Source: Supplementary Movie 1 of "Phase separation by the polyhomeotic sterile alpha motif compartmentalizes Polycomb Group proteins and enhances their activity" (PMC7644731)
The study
The authors mix purified proteins with chromatin or DNA in vitro to ask how the sterile alpha motif (SAM) of Ph acts on chromatin. They use Mini-Ph, a truncated Ph made in E. coli that keeps the HD1, FCS zinc finger and SAM domains.

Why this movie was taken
It is part of the basic description of mixtures of Mini-Ph and chromatin. There are no cells. Chromatin is plasmid DNA assembled with Xenopus histones. One grey channel is shown: Alexa 647 on Mini-Ph, so brighter means more labelled Mini-Ph; chromatin is not shown. The bright bodies are what the authors call Mini-Ph-chromatin condensates. Samples sit in glass-bottom wells; movies were taken on a spinning-disk confocal with a 100x oil objective. Single panel, 13 frames. The printed clock, partly cut off at the left, runs from 0:00 to 4:00, probably min:s (about 20 s per frame if evenly spaced). Scale bar 5 µm.

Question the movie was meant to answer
How do the Mini-Ph-chromatin bodies behave over time, in shape, size, position and relation to one another?

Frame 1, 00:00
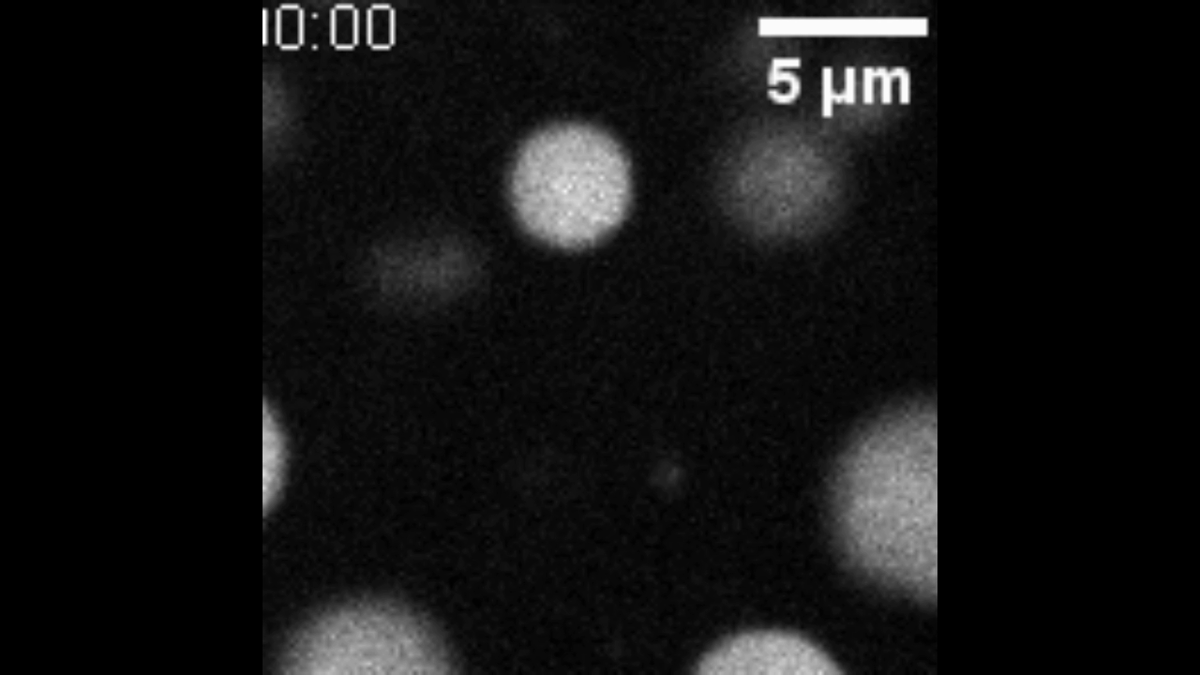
Polyhomeotic is a subunit of the Polycomb complex PRC1, which compacts and silences chromatin in flies. Mini-Ph keeps the parts likely to matter for condensation: a SAM domain, known from other work to join head-to-tail with other SAMs, and an FCS zinc finger that binds nucleic acid. Each chromatin plasmid offers many binding sites, so many weak Mini-Ph-DNA and SAM-SAM contacts could plausibly gather both components into a dense phase. Only Mini-Ph is labelled, so chromatin inside the bodies is taken from the authors' description.

The mixture has already demixed when filming starts. Mini-Ph is concentrated in separate bodies, while the solution between them is nearly dark, so comparatively little labelled protein remains there. The body in sharpest focus is about 3.5 µm across, nearly circular and evenly filled with Mini-Ph, with no visible core or shell. Such rounding suggests surface tension has had time to act, as in a liquid, but a settled gel could look the same. Larger bodies, one at least 5 µm, lie nearby; the dim, blurred ones are probably above or below the focal plane, not poorer in Mini-Ph.

The test is what happens when bodies meet: liquid drops should fuse and round up again, whereas solids should stick and keep their outlines.

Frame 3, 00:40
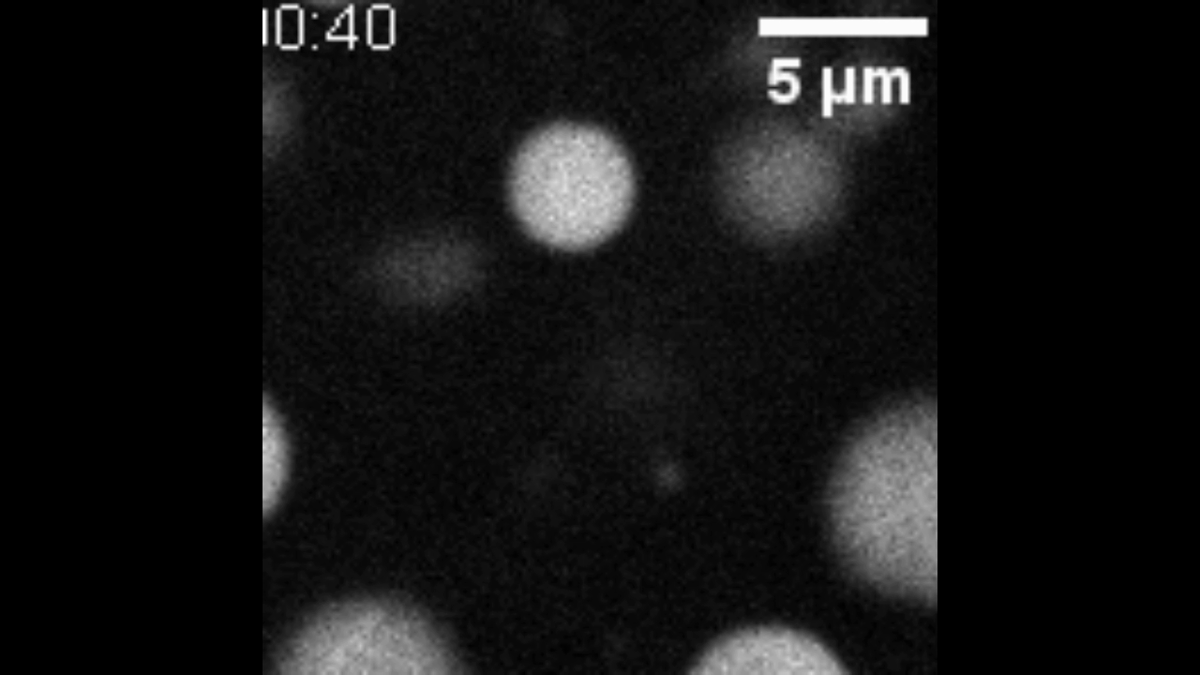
The Mini-Ph-chromatin bodies hold their places over these 40 s, and none of those in focus touch, so the fusion test has not yet begun. The sharply focused body stays round and evenly filled with Mini-Ph. A free sphere of its size in a watery buffer should wander several micrometres in this time, yet it and even the small speck barely move, so they are probably resting on or stuck to the glass.

The one new feature is a very faint, broad Mini-Ph haze in the formerly dark solution below the sharp body, absent at 20 s. It is most likely a condensate drifting or sinking toward the focal plane from above, since dense droplets tend to settle; new condensation there is possible, but would more likely start as a small spot.

Several bodies look very slightly wider, which could be slow uptake of material or a small focus shift, so I would not call it growth.

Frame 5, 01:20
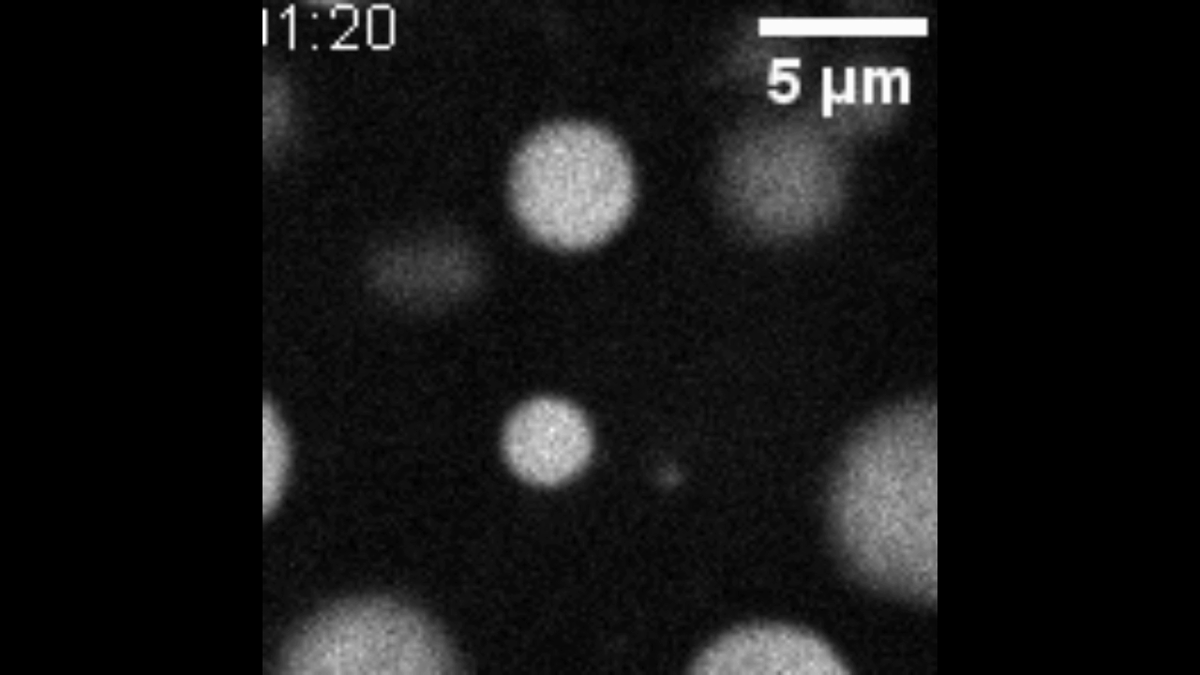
A Mini-Ph-chromatin body has come into the focal plane, probably by settling. By 01:00 the haze has gone from its old place, and a sharp, round condensate sits about 3 µm to the side. A sphere this size drifting freely in watery buffer would cover about that distance in 20 s, so it may well be the same body, though its path was not recorded. It appears already micrometre-sized and as bright as its neighbours, which favours arrival over new condensation and suggests a similar Mini-Ph concentration.

A second haze, fainter and broader, now lies between the newcomer and the large body at the edge of view, at both 01:00 and 01:20. It is probably another condensate still well out of focus, or the first one drifted there, which would make the newcomer a different body.

Once there the newcomer stops moving sideways, as expected if it has landed on and stuck to the glass. Its outline widens from roughly 2.3 to 2.5 µm by 01:20. It has probably sunk further, so that the plane cuts a wider section, or spread on the glass. Uptake of material is less likely, because the larger sharp body nearby barely changes.

The newcomer touches neither that body nor the small speck, so fusion remains untested.

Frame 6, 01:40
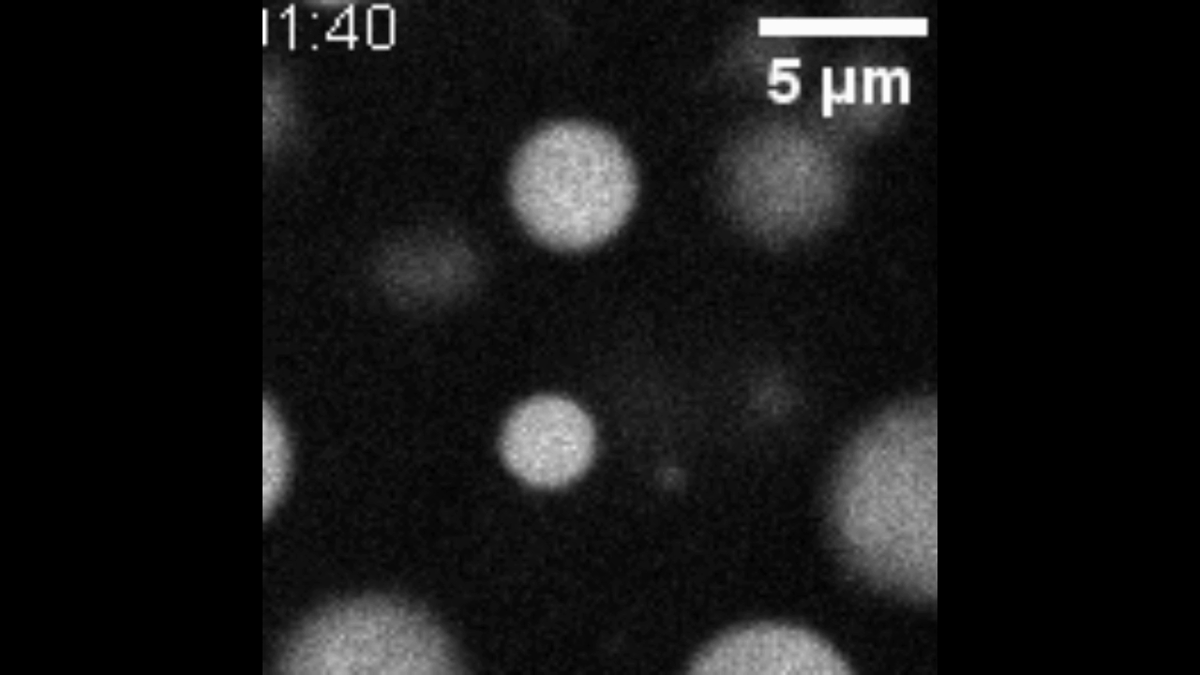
More Mini-Ph-chromatin material seems to be coming down from the solution above. A faint patch of Mini-Ph about 1.5 µm across now lies between the settled newcomer and the large body at the edge of view, where there was only a very faint haze 20 s ago. A broader, still fainter haze lies beside the newcomer, about 3.5 µm from the patch. A similar haze came just before the newcomer arrived, so these are probably two condensates approaching the focal plane, the one giving the tighter patch perhaps closer to it. New condensation at the patch cannot be excluded, but it would not readily explain the broad haze.

The newcomer stays in place, round and evenly filled with Mini-Ph, while its outline widens again, from about 2.5 to 2.7 µm. Further sinking or spreading on the glass still fits best, since the larger sharp body hardly changes. The small speck also stays put.

No bodies in focus have touched, so fusion remains untested, but each arrival makes an encounter likelier.

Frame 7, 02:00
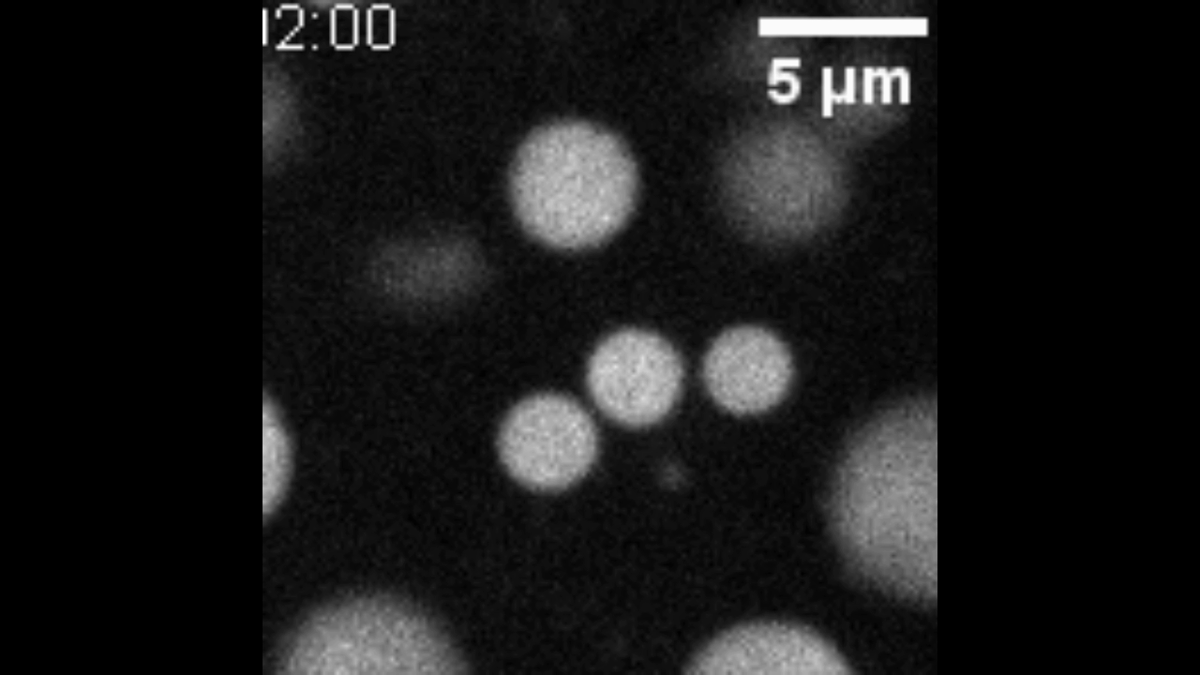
Two more Mini-Ph-chromatin condensates have come down into the focal plane, so the material above is still settling. Each lies within about 1 µm of one of the faint signals seen at 01:40, and both are already round, evenly filled with Mini-Ph and about as bright as the first newcomer. Condensing two such bodies from the nearly dark solution in 20 s is unlikely, so arrival fits much better. They are similar in size, roughly 2.8 and 2.6 µm. The first newcomer has widened a little more, to about 2.8 µm, without moving.

The middle arrival now sits beside the first newcomer across a gap of only about 0.4 µm, close to the resolution limit, and about 0.7 µm from the other arrival. All three keep separate, nearly circular outlines, with no bridge of Mini-Ph between them. Fusion is therefore still untested, but the closest pair could now meet with very little movement.

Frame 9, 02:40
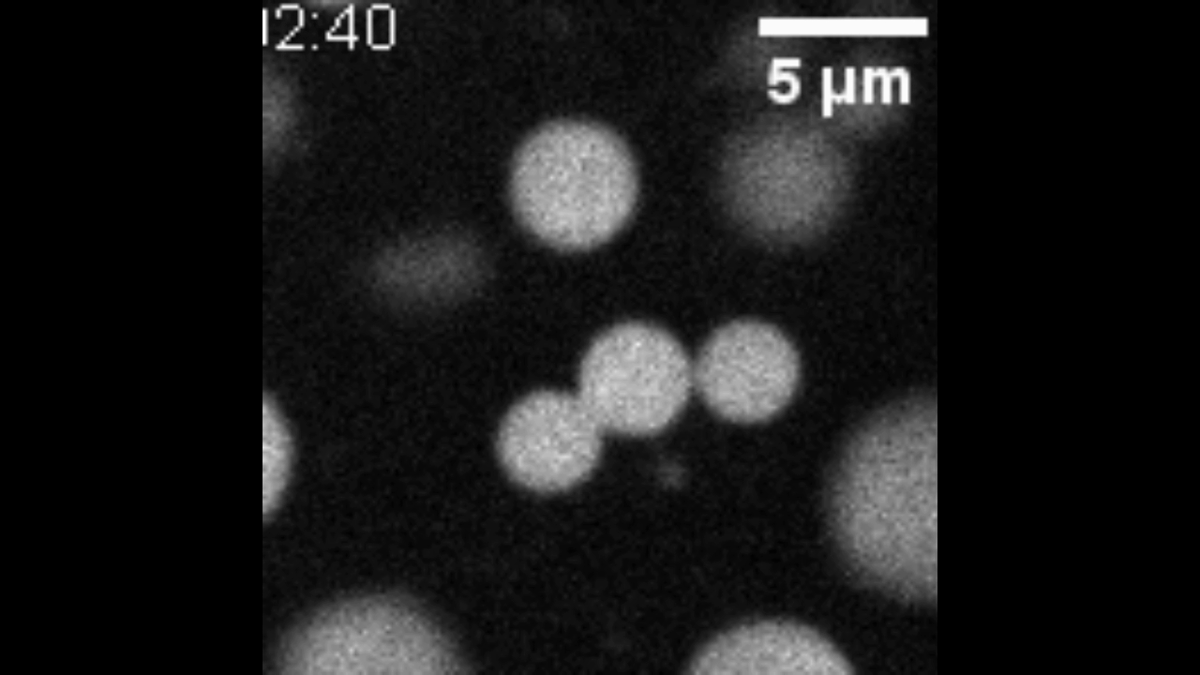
The fusion test has begun: the first newcomer and the middle condensate now share a bridge of Mini-Ph. They were barely separated at 02:20, but by 02:40 the gap has become a neck roughly 1.4 µm wide, nearly as bright as the bodies. Blur alone would make two unmerged bodies this close look joined by about 1 µm, so the bridge is probably real but young. Mini-Ph is probably rearranging its SAM-SAM and DNA contacts across the boundary, letting surface tension open the neck as in a liquid. The pair still has two rounded lobes, so sticking without full merging remains possible.

Their centres hardly moved; the outlines widened until they met. Since 02:00 the middle body grew from about 2.8 to 3.3 µm and the third from 2.6 to 2.9 µm, while the older sharp body widened by only about 2%. Each new arrival widens fast just after it appears and then more slowly, on its own schedule, so sinking or spreading on the glass fits better than general uptake or a focus shift. In other experiments Mini-Ph condensates wet glass [PMC10821450].

The middle and third bodies are now almost touching. Mini-Ph signal in their gap reaches about 60% of the lobes, but most of that could be blur, so I would not yet call it a bridge.

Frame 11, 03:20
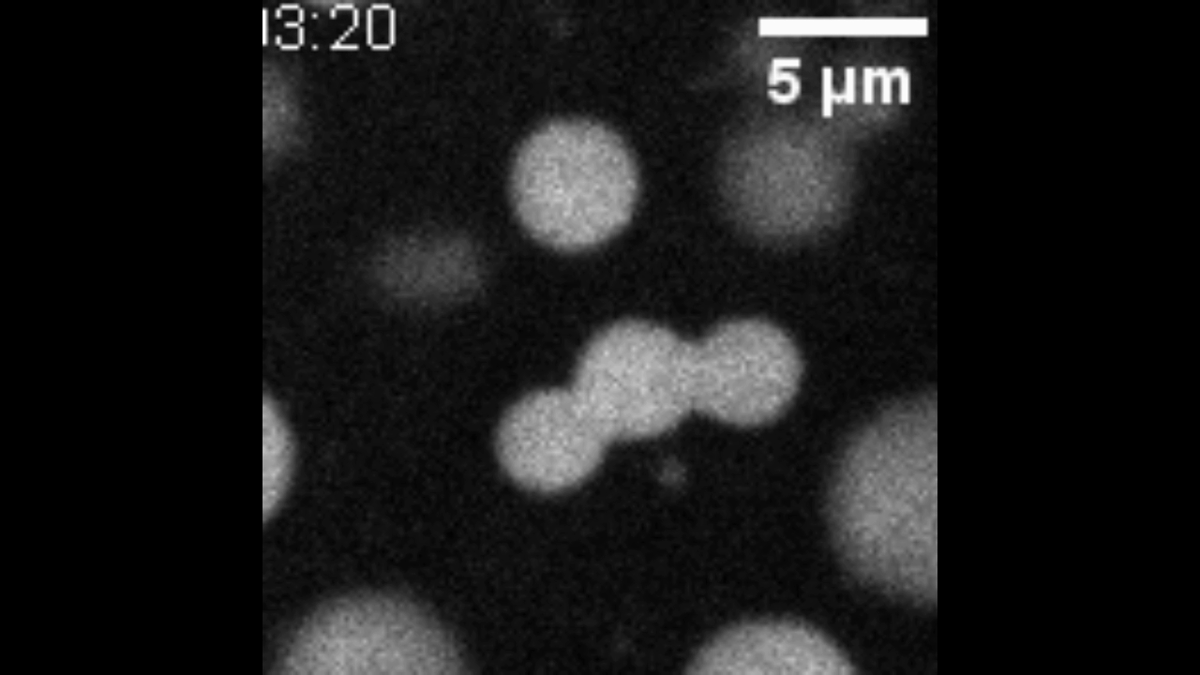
The middle and third Mini-Ph-chromatin condensates have begun to fuse too, so three bodies now form one bent chain. Their faint contact opened into a neck about 1.7 µm wide by 03:00, then widened more slowly to about 2 µm by 03:20. The older neck has reached nearly the same width, and both are about as bright with Mini-Ph as the lobes, with no visible seam.

Dense material has probably flowed into the necks: circles fitted to the middle and third lobes would barely touch, so geometric overlap alone cannot explain the bridge. That favours liquid-like behaviour over rigid sticking, with surface tension filling the sharply curved crevices first, hence the fast start and slowdown.

The lobes have not drawn together or rounded up, and the chain is no shorter. The condensates are probably very viscous, perhaps also held by the glass; a gel that stops partway is still possible.

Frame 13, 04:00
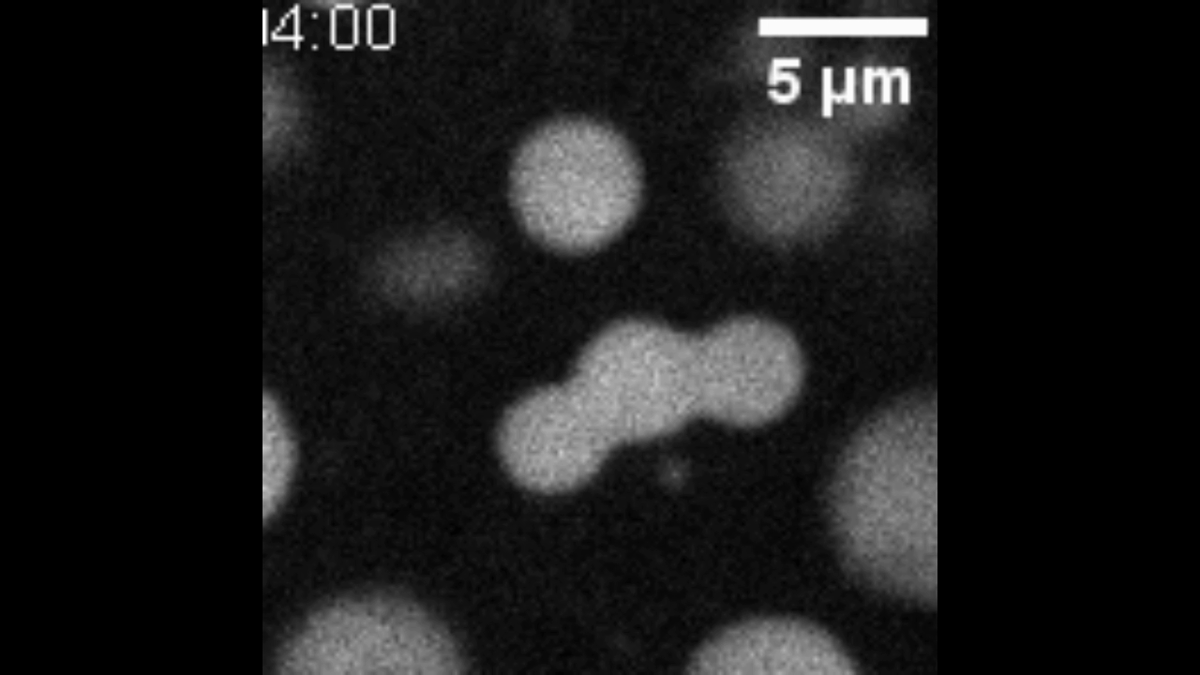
The three joined Mini-Ph-chromatin condensates are still fusing, slowly. By 04:00 both necks have widened from about 2.0 to 2.3 µm. The isolated sharp body is only about 1% wider over the same 40 s and the lobes 2-3%, perhaps from a small focus shift or more spreading, so most of this widening is probably real flow. Surface tension is likely filling the crevices as SAM-SAM and DNA contacts break and re-form. This weakens the idea that the bridges had already set.

The chain keeps its length and bend, and the lobes stay distinct. A minute or more after contact, that suggests very viscous material, probably also held by the glass.

A new faint Mini-Ph haze near the blurred upper body may be another condensate settling.

The movie thus shows arrival from out of focus, contact and partial fusion, as expected of slow, liquid-like bodies. Recording ends before any rounding into one body, so later gelling cannot be excluded.

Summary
Mini-Ph and chromatin form a dense phase, probably held together by many weak SAM-SAM and protein-DNA contacts. At 00:00 Mini-Ph is already concentrated in round, evenly filled bodies, with little left in the solution between them. Bodies already in focus stay in place, probably because they rest on the glass.

Condensates then appear to settle from above. A faint haze at 00:40 is followed by a round newcomer by 01:00; fainter hazes persist nearby, and two more bodies arrive beside the newcomer by 02:00. Each widens after arrival, fast and then slowly, most likely because it sinks further or spreads on the glass; in other experiments Mini-Ph condensates wet glass [PMC10821450].

By 02:40 the first two share a bridge of Mini-Ph, and by 03:00 the third has joined. The necks widen quickly at first, then slowly, both to about 2.3 µm by 04:00. Surface tension probably pulls material into the crevices as contacts break and re-form. The chain does not shorten, which suggests very viscous material, adhesion to the glass, or both.

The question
Isolated bodies keep their shapes and positions. The sharp one widens gradually by about 7% over 4 minutes, and the large ones at the edge by about 9% or more, from spreading, focus or uptake; the movie cannot tell which. New bodies come into focus, and three neighbours meet and partly fuse, their necks still widening at the end. The movie answers the descriptive question clearly for these few bodies: compare 00:00 with 01:20 and 02:00 for arrival, and 02:00 with 02:40 and 04:00 for contact and fusion.

It only partly answers whether the bodies are liquid. Growing necks favour slow flow over rigid sticking, but rounding into one body is never seen, so later gelling remains possible. The study's companion recordings, one with DNA instead of chromatin, look alike: necks open, yet lobes are still visible after 5 and 6 minutes or more. One focal plane shows neither settling nor height directly, and chromatin is not visible.

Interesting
First, the necks open while the lobes' centres stay put. This could mean that glass holds the bodies, or that their interior is very viscous; I am fairly sure of the pattern, not the cause. Longer movies on passivated glass, and optical-tweezer fusion away from surfaces, would separate the two.

Second, a dim, out-of-focus body to the side of the sharp round one stays elongated for all 4 minutes. It may be a pair whose fusion has stalled, or simply two bodies lying close together. Confidence is low; z-stacks would decide, and bleaching one half would test mixing.

Third, two bodies arrive right beside the first newcomer within one 20 s interval. They could have come down as a loose cluster, perhaps linked by chromatin strands too faint to see here, or landed there by chance. Confidence is low. Labelling both DNA and Mini-Ph, fast three-dimensional tracking and landing statistics from many fields would test this.

